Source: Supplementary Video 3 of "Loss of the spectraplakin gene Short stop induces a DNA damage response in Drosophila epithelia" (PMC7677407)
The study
The authors deplete Shot, a large protein that crosslinks actin and microtubules, in fly wing discs and in cultured Drosophila S2 cells, and test how cells respond, alone or together with loss of stress-response genes such as gadd45.

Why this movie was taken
It is the double-knockdown condition, S2 cells treated with RNAi against both shot and gadd45; companion movies show untreated control cells and shot RNAi alone. Cells stably express GFP:CID (green, marks centromeres) and mCherry:alpha-tubulin (red, marks microtubules and the spindle). Single panel, live epifluorescence, 60x objective stated for the S2 imaging, three z-planes per time point, taken every 30 s or 1 min (which one is not stated for this movie). Filming began before nuclear envelope breakdown. The first frame has no clock; the last shown reads 01:24:30, probably h:min:s. Still images in the paper are timed from nuclear envelope breakdown; it is unsure whether this clock is too. No scale is given.

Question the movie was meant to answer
How do the centromeres and microtubules behave over time in a cell depleted of both Shot and GADD45, and does the cell divide, and when?

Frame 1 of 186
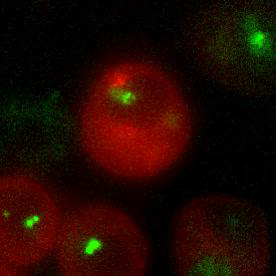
The central S2 cell is still before nuclear envelope breakdown, probably in late G2 or early prophase. Its intact nucleus excludes most soluble mCherry:alpha-tubulin, leaving a dim zone above tubulin-rich cytoplasm. One bright tubulin focus sits at the nuclear edge, probably a centrosome nucleating an aster; no second focus or spindle is evident. GFP:CID, the centromeric histone H3 variant, marks a tight cluster of centromeres just beneath that focus. Neighbouring cells also hold their centromeres in one or two clumps, consistent with the interphase clustering known in Drosophila cells, so clustering alone is not a sign of mitosis. A faint patch at the opposite nuclear edge could be out-of-focus signal.

Normally, centrosomes separate, the envelope opens and microtubules capture kinetochores built on CID chromatin. The spindle checkpoint delays anaphase until kinetochores attach; then sister centromeres part and the cell cleaves. S2 cells can also build spindle poles without centrosomes.

Shot links actin to microtubules, so its loss could disturb spindle assembly, positioning or chromosome capture. GADD45 acts in stress signalling, and removing it too asks whether that response shapes the mitotic outcome. Centromere alignment, separation and cleavage will be the readouts; nothing here yet shows a defect.

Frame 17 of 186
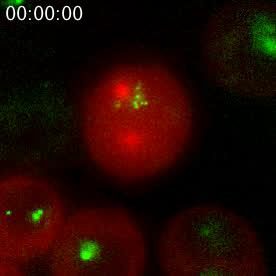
The cell has entered mitosis, and its nuclear envelope has now lost its barrier. Nuclear mCherry:alpha-tubulin stays near 0.6 of the cytoplasmic level until a minute earlier, leaks in to about 0.8 half a minute before, and now nearly matches the cytoplasm. The clock reads zero here, so it is probably timed from nuclear envelope breakdown.

Before that, the first tubulin focus grew brighter and a second strengthened at the facing side of the nucleus. Two asters were therefore in place before breakdown, probably as centrosomes recruited gamma-tubulin and nucleated more microtubules. The second focus brightened where it was rather than visibly migrating, so its centrosome may already have separated, or come into focus. The faint side patch noted earlier did not become a pole.

The CID cluster loosened into separate centromeres, probably as chromosomes condensed and interphase clustering dissolved. They remain close to the first aster, one beside it, so chromosomes must still be captured from both poles and aligned. Early mitotic entry shows no clear defect.

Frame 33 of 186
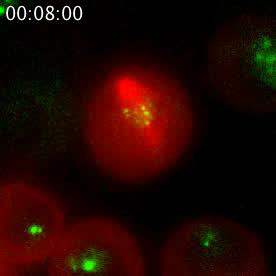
The cell is in prometaphase, building a bipolar but lopsided spindle. Frames here are 30 s apart on the clock. From about 2.5 min after envelope breakdown, the first aster thickened into a dense wedge of microtubules reaching toward the chromosomes, probably through continued centrosomal nucleation plus growth around chromatin and kinetochores. By 4 min the second pole had lost its compact focus and become a faint streak pointing at the centromeres from the other side. That half-spindle may hold fewer microtubules, or the spindle may be tilted so that this pole lies out of focus.

The CID-marked centromeres have left the side of the first aster and now lie between the two tubulin masses, consistent with capture from both sides. They briefly formed a loose row, but spread again by 8 min, so no stable metaphase plate has formed, and there is no sign of anaphase. The spindle also sits off-centre. Incomplete alignment this early is normal; only its persistence would suggest a knockdown effect.

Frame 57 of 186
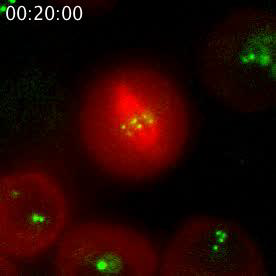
The cell is balancing its spindle and bringing its chromosomes toward a metaphase-like arrangement. The second half-spindle stays weak until about 14 min, then becomes a broad tubulin mass from 16 min, so the earlier lopsidedness was not lasting. Microtubules were probably added there by nucleation around chromatin, augmin-dependent branching and kinetochore-fibre growth, although the spindle may also have tilted into focus.

The CID-marked centromeres stay between the two halves throughout. They first form a compact, shifting cluster, then by 18–20 min spread into an uneven band across the spindle, as expected when kinetochores are pulled from both poles. Some spots look paired around 14 min, possibly sisters under tension, but pairs cannot be assigned reliably. The band now lies near the cell centre.

No centromere groups separate poleward, so the checkpoint is probably still holding anaphase off. Twenty minutes is not clearly abnormal for S2 cells; the double knockdown has not prevented a bipolar spindle here.

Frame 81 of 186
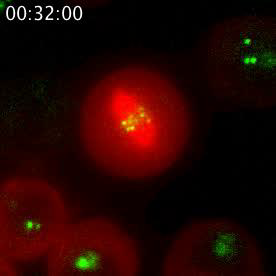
The cell is holding a metaphase-like state: its spindle stays bipolar and its chromosomes stay at the equator without anaphase starting. The two half-spindles become better matched from about 26 min, flanking the centromeres as dense tubulin wedges. The spindle's brief dimming at 22 min is probably a focus shift, since centromeres in a neighbouring cell change appearance too.

From 26 min, the CID spots form a band roughly perpendicular to the spindle axis, in places resembling two adjacent rows. That would fit sister kinetochores pulled toward opposite poles while cohesin still joins them, though individual pairs cannot be followed. The band remains several spots deep and its members keep shifting, so alignment is looser than a tight plate.

The checkpoint may still be sensing an incomplete or unstable attachment, or cyclin B and securin may simply not have been degraded enough yet. The untreated cell in the companion control movie parts its sisters at about 31.5 min after envelope breakdown, so at 32 min this cell has only just reached that time and a delay cannot be claimed.

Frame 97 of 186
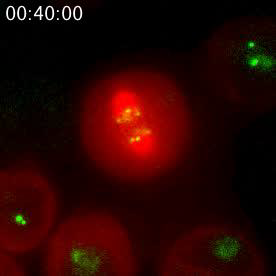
The cell has entered anaphase: its sister chromatids have separated and are moving toward opposite poles. The CID-marked centromeres still shared one loose equatorial band at 38.5 min, form two groups from 39 min, and have a clear gap between them by 39.5 min. This abrupt split after a long hold suggests that the checkpoint was satisfied, letting the APC/C target securin and cyclin B for destruction and separase cut cohesin.

Each group now overlaps the inner part of a half-spindle, while the outer ends of the tubulin masses have moved only slightly apart. Most separation so far therefore fits anaphase A, in which kinetochore fibres shorten, probably through kinesin-13-driven depolymerization and poleward flux. Both groups are several spots deep, so some chromatids may trail others, but no distinct centromere remains stranded midway.

The cell is still round, without a furrow. Anaphase comes about 7–8 min later than in the untreated companion cell, which splits at about 31.5 min. In the shot RNAi companion, the centromeres are still in one equatorial group at 180 min. Losing GADD45 as well may therefore have let this cell past a Shot-dependent hold, but that rests on one cell per condition.

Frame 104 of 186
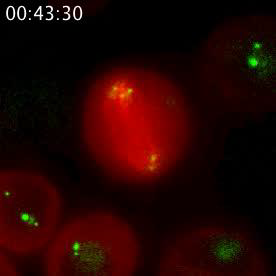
The cell has moved from anaphase A into anaphase B: its spindle is lengthening and carrying both chromatid sets toward opposite sides of the cell. Separation speeds up after about 41 min, and by 43.5 min the CID-marked centromere groups are roughly three times as far apart as at 40 min. They now lie about where the outer ends of the half-spindles were, or beyond, so kinetochore-fibre shortening alone cannot explain their travel; the poles must have moved too. In Drosophila embryos, kinesin-5 slides antiparallel microtubules apart while depolymerization at the poles is suppressed, and similar forces probably act here.

The dense tubulin wedges shrink as a broader microtubule array spans the gap, consistent with kinetochore-fibre loss and central spindle growth, although focus is also shifting. One centromere trails slightly in one group but keeps moving with it, and none is visibly stranded. That group shows fewer spots, probably from overlap or focus, so unequal segregation cannot be inferred. No clear furrow has formed.

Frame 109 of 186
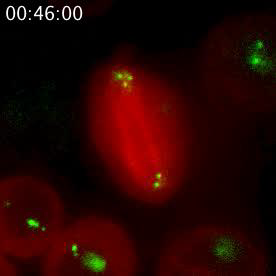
The cell is finishing anaphase B and has begun to elongate with its spindle. The CID-marked centromere groups move about a third farther apart, steadily until 45 min and then more slowly, as if spindle lengthening is nearing its limit. Over the same period the nearly round cell becomes an oval along the spindle axis. Spindle elongation, astral microtubules and cortical contraction around the equator, while the poles relax, probably all contribute.

Tubulin now forms a long array between the chromatid sets, with streaks along its sides by 46 min. This strengthens the case for a central spindle, the antiparallel bundles that in other Drosophila cells help Pavarotti and RacGAP50C (centralspindlin) activate Rho through Pebble. One flank looks straighter, but there is no definite furrow yet. A faint bulge beyond one pole from about 45.5 min may be a polar bleb, common in dividing S2 cells. No centromere is visibly lagging, so the double knockdown has not prevented chromosome separation here.

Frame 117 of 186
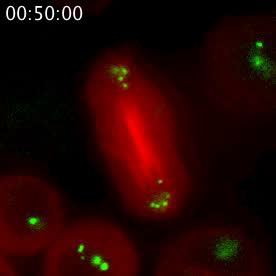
The cell is in late anaphase, compacting its central spindle while its body continues to lengthen and narrow. At 46.5–47.5 min, tubulin still forms parallel streaks; from 48 min these merge, and by 50 min one short, dense bundle lies midway between the chromatid sets. Antiparallel bundling by Feo (the PRC1 homologue) and centralspindlin could do this. The cell narrows along its whole length, as expected when a cell of constant volume elongates. It is still widest around the bundle, so although one flank has flattened there is no waist, and nothing yet shows an actomyosin ring contracting.

The CID-marked groups move roughly a fifth farther apart, mostly through one set advancing as its end of the cell extends. More centromeres now show in that set, supporting focus or overlap for its earlier low count. One spot becomes distinct on its equatorial side from about 49.5 min: probably a trailing centromere, or one coming into focus. It lies well away from the equator, so a segregation error cannot be claimed.

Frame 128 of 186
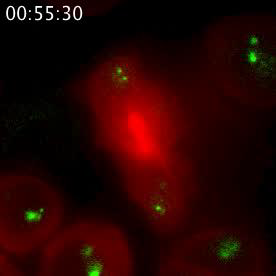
The cell is reorganising its midzone for cytokinesis, but its furrow is not advancing clearly. The central-spindle bundle loses roughly a third of its length while becoming thicker and brighter, and stays midway between the chromatid sets. Microtubules are probably being bundled more tightly by Feo and centralspindlin while those outside the overlap are lost. Constriction into a midbody would narrow the bundle, and that is not seen.

The cortex changes unevenly: the cell stays broad around the bundle, and by 54.5–55.5 min a shallow indentation lies nearer the bundle's end facing the set with the trailing centromere. It is one-sided, so there is still no definite, symmetric furrow. Faint bulges beyond that pole and beside the other set probably reflect blebbing.

The chromatid sets separate only slightly more, so anaphase B is nearly over. The trailing centromere moves poleward with its set without catching up, then fades. Other CID spots also become fewer and fainter, probably through defocus or clustering, so loss cannot be inferred.

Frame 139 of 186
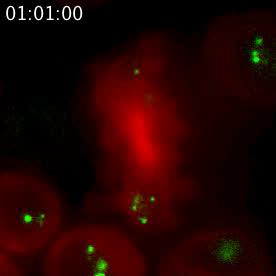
The cell is slow to cleave: its cortex is blebbing while the equator stays broad around the central spindle. The shallow indentation seen at 55.5 min does not deepen, and bulges form around it, beside one chromatid set from about 57 min and beyond the other by 59 min. Actomyosin contraction is probably pushing cytoplasm through weakly attached cortex instead of being focused into an equatorial ring. Losing Shot's actin–microtubule links could contribute, but protrusions at the poles are also described in dividing S2 cells [PMC6003134].

The midzone bundle persists without narrowing into a midbody. It dims by 61 min, through microtubule loss or defocus. The chromatid sets stop separating, although the line between them swings slightly.

The trailing centromere is bright again at 56.5 min, so its fading was defocus, and it later lies nearly level with its set, whose spots spread out. The other set shows fewer spots. The faint, diffuse patch nearer the midzone resembles the one seen at the cell's side since before envelope breakdown, so it is probably not a laggard. About 22 min after anaphase onset this cell has no deep furrow, whereas a dim untreated cell beside the control already has a waist about 15 min after its onset.

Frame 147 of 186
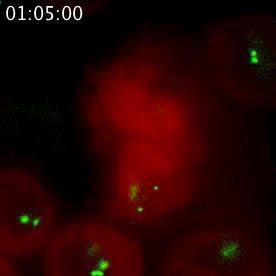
The cell is dismantling its central spindle while its tubulin resolves into two lobes, one for each chromatid set. From 61.5 min the midzone bundle fades at its middle first, leaving a brighter patch on each side by 62.5 min. By 65 min both patches have spread into diffuse signal. Microtubules are probably depolymerising and releasing soluble tubulin. Defocus may contribute, but sharp CID spots in one set argue against it as the whole cause.

From about 64.5 min, a thin dim line crosses the equator between the lobes, with a notch on one flank. It is probably a furrow entering from one side or a new daughter boundary, but the opposite flank stays broad and no compact midbody is visible. Completed cytokinesis cannot be claimed.

The blebs around the better-seen set are drawn back into a smoother, rounder outline, and its centromeres move slightly toward the equator, probably as that end relaxes and shortens. The other set's distinct spot fades, probably through defocus; the faint inner patch there is unchanged and probably not a centromere.

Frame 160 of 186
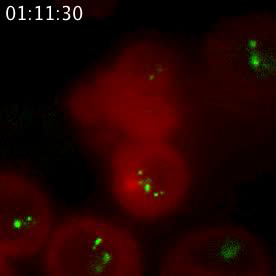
The cell is pinching into two daughters and leaving mitosis, its furrow cutting in from one flank first. The notch deepens, the opposite flank draws in by about 70 min, and a narrow waist separates the lobes by 71.5 min. That is about 30 min after anaphase onset, roughly twice the interval in the dim untreated cell beside the control. No midbody is resolved and the tubulin signal still meets across the waist, so abscission cannot be judged.

The better-seen daughter rounds up, probably as its cortex relaxes. From about 68 min a tubulin focus strengthens beside its centromeres, probably a centrosome still nucleating microtubules. Beyond them a dim zone becomes clear by 70–71.5 min, consistent with a re-formed envelope excluding tubulin. Its CID spots gather along the side facing the focus, as in the parent nucleus, probably a legacy of poleward pulling.

The other daughter stays irregular, with a bulge growing on one side from about 69.5 min. Only one or two faint centromeres show there, probably through defocus, so unequal segregation remains untested.

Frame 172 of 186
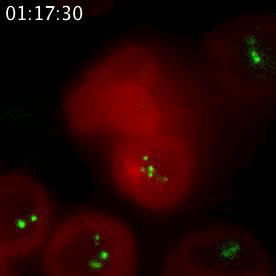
The daughters are settling into early interphase while pressing closer together, with abscission still unproven. The better-seen daughter moves toward its sister, the reverse of the earlier separation, probably as the cortex relaxes and the cells re-adhere. The sharp notch on one flank persists and tubulin signal still meets at the contact, but no midbody is resolved, so a cytoplasmic bridge and simple overlap look alike. No furrow regression is evident.

In the better-seen daughter, the tubulin focus stays beside the centromeres, fitting a centrosome anchored to the nucleus. The CID spots keep their arrangement, with the middle ones packed together, but have not merged into the few large clumps of the neighbours, so interphase clustering is probably incomplete. The dim nuclear zone loses contrast, more likely through defocus than renewed envelope breakdown.

The other daughter becomes more compact as its bulge blends into the cell body. A dimmer rounded region where its centromeres lay at 71.5 min could be its nucleus, or a bleb. Its CID signal is nearly lost, leaving chromosome distribution untestable.

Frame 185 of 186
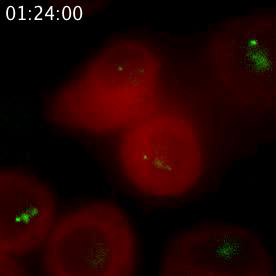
Both daughters are now settled into early interphase, each with centromeres of its own. In the irregular daughter, CID spots reappear from 78.5 min and several are visible by 84 min. They lie in or beside the rounded, tubulin-poor zone, which is therefore more likely a re-formed nucleus than a bleb. That daughter also extends away from its sister on one side, probably by spreading.

In the rounder daughter, the tubulin focus fades by about 81 min while CID spots stay sharp, so the centrosome has probably lost nucleating activity, unless it moved out of focus. Interphase S2 centrosomes are known to shed pericentriolar material and nucleate little, so the focus was probably a mitotic remnant. CID blurring at 84 min is defocus, since a neighbour's spots blur too.

The cell has divided, with anaphase near 39 min and slow furrowing. The daughters stay in contact, so abscission and equal segregation remain unproven. Anaphase was only modestly later than in the untreated companion cell, at about 31.5 min.

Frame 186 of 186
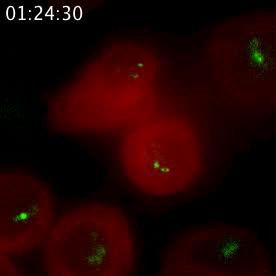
The two daughters do not visibly change state in this last half minute: both keep their shape, their contact and an even, spindle-free tubulin signal, as expected of cells in early interphase. Different centromeres come into view instead. In the irregular daughter, one CID spot fades as two others sharpen, and in the rounder daughter an outlying spot is lost while the main group resolves into distinct spots. CID spots in neighbouring interphase cells change at the same time, so this is a focus shift rather than centromere movement or loss.

The shift does show that each daughter's centromeres lie at several depths, so they have probably not gathered into one tight interphase cluster, and single-frame counts miss some. Equal segregation therefore stays untested. With Shot and GADD45 depleted, this cell still built a bipolar spindle, separated its chromatids near 39 min and formed two daughters that remain apart, though abscission is unproven. The untreated companion separates its chromatids near 31.5 min, while the shot RNAi companion has not done so by 180 min. The timing therefore fits a rescue of chromatid separation by GADD45 loss, if these single cells are typical.

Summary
A dividing cell must capture every chromosome from two poles before the spindle checkpoint permits anaphase, then cleave between the separated sets. This S2 cell, depleted of Shot and GADD45, begins before envelope breakdown with clustered centromeres. Its nucleus loses its tubulin barrier at 0 min, with two asters in place. The spindle is lopsided from about 4 min and gains its second half by 16 min. Centromeres form a loose, shifting equatorial band by 18–20 min and hold there, probably under checkpoint restraint, until sisters separate at 39–40 min. Spindle elongation carries them apart from about 41 min. The central spindle compacts by 50 min and fades from 61.5 min, while the cortex blebs and the equator stays broad. A one-sided notch appears near 64 min and a narrow waist by 71.5 min. The better-seen daughter shows a nucleus-like zone by 70–71.5 min; both hold centromeres at 84.5 min and remain in contact.

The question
Largely answered for this cell. It divides: centromeres align loosely (frame 81), sisters separate at 39–40 min (frames 94–97), and the sets travel apart as the spindle elongates (frames 97–117). Two lobes are divided by a narrow waist at about 71.5 min (frame 160) and remain separate daughters to the end (frame 186). Microtubules build a bipolar spindle, then a central spindle that later disassembles. The untreated companion separates its sisters at about 31.5 min, so this cell is only some 7–8 min later. The shot RNAi companion keeps its centromeres in one equatorial group to 180 min. The contrast fits GADD45 loss releasing a hold caused by Shot loss. With one cell per condition it does not prove it, and there is no movie of gadd45 RNAi alone. Abscission and equal segregation remain unproven because no midbody is resolved and many centromeres are out of focus.

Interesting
Chromatid separation is near control timing, but cleavage looks late: the waist comes about 30 min after anaphase onset, against about 15 min in a dim untreated cell beside the control. The central spindle also fades (61.5–65 min) before a clear waist forms, amid blebbing. GADD45 loss may relieve the anaphase hold without restoring links between microtubules and the actomyosin ring that need Shot. The delay is moderately sure, given focus and one comparison cell; the cause is a guess. Imaging Feo or Pavarotti with myosin in full z-stacks, across single and double knockdowns with Shot rescue, would test it.

One half-spindle stays weak until about 14 min, then fills. The control spindle looks balanced by about 6 min, and the shot RNAi spindle also often has one brighter half. Shot loss may slow one centrosome's maturation, with chromatin-driven nucleation compensating, or these spindles may simply tilt. Confidence is low to moderate; gamma-tubulin or Centrosomin imaging in z-stacks would decide.

A trailing centromere (49.5 min) later lies nearly level with its set, suggesting a transient merotelic attachment that resolves, or a normal straggler. Its position is fairly sure, the attachment error a guess. Counting centromeres in three dimensions, with a DNA marker and lagging rates across conditions, would test it.

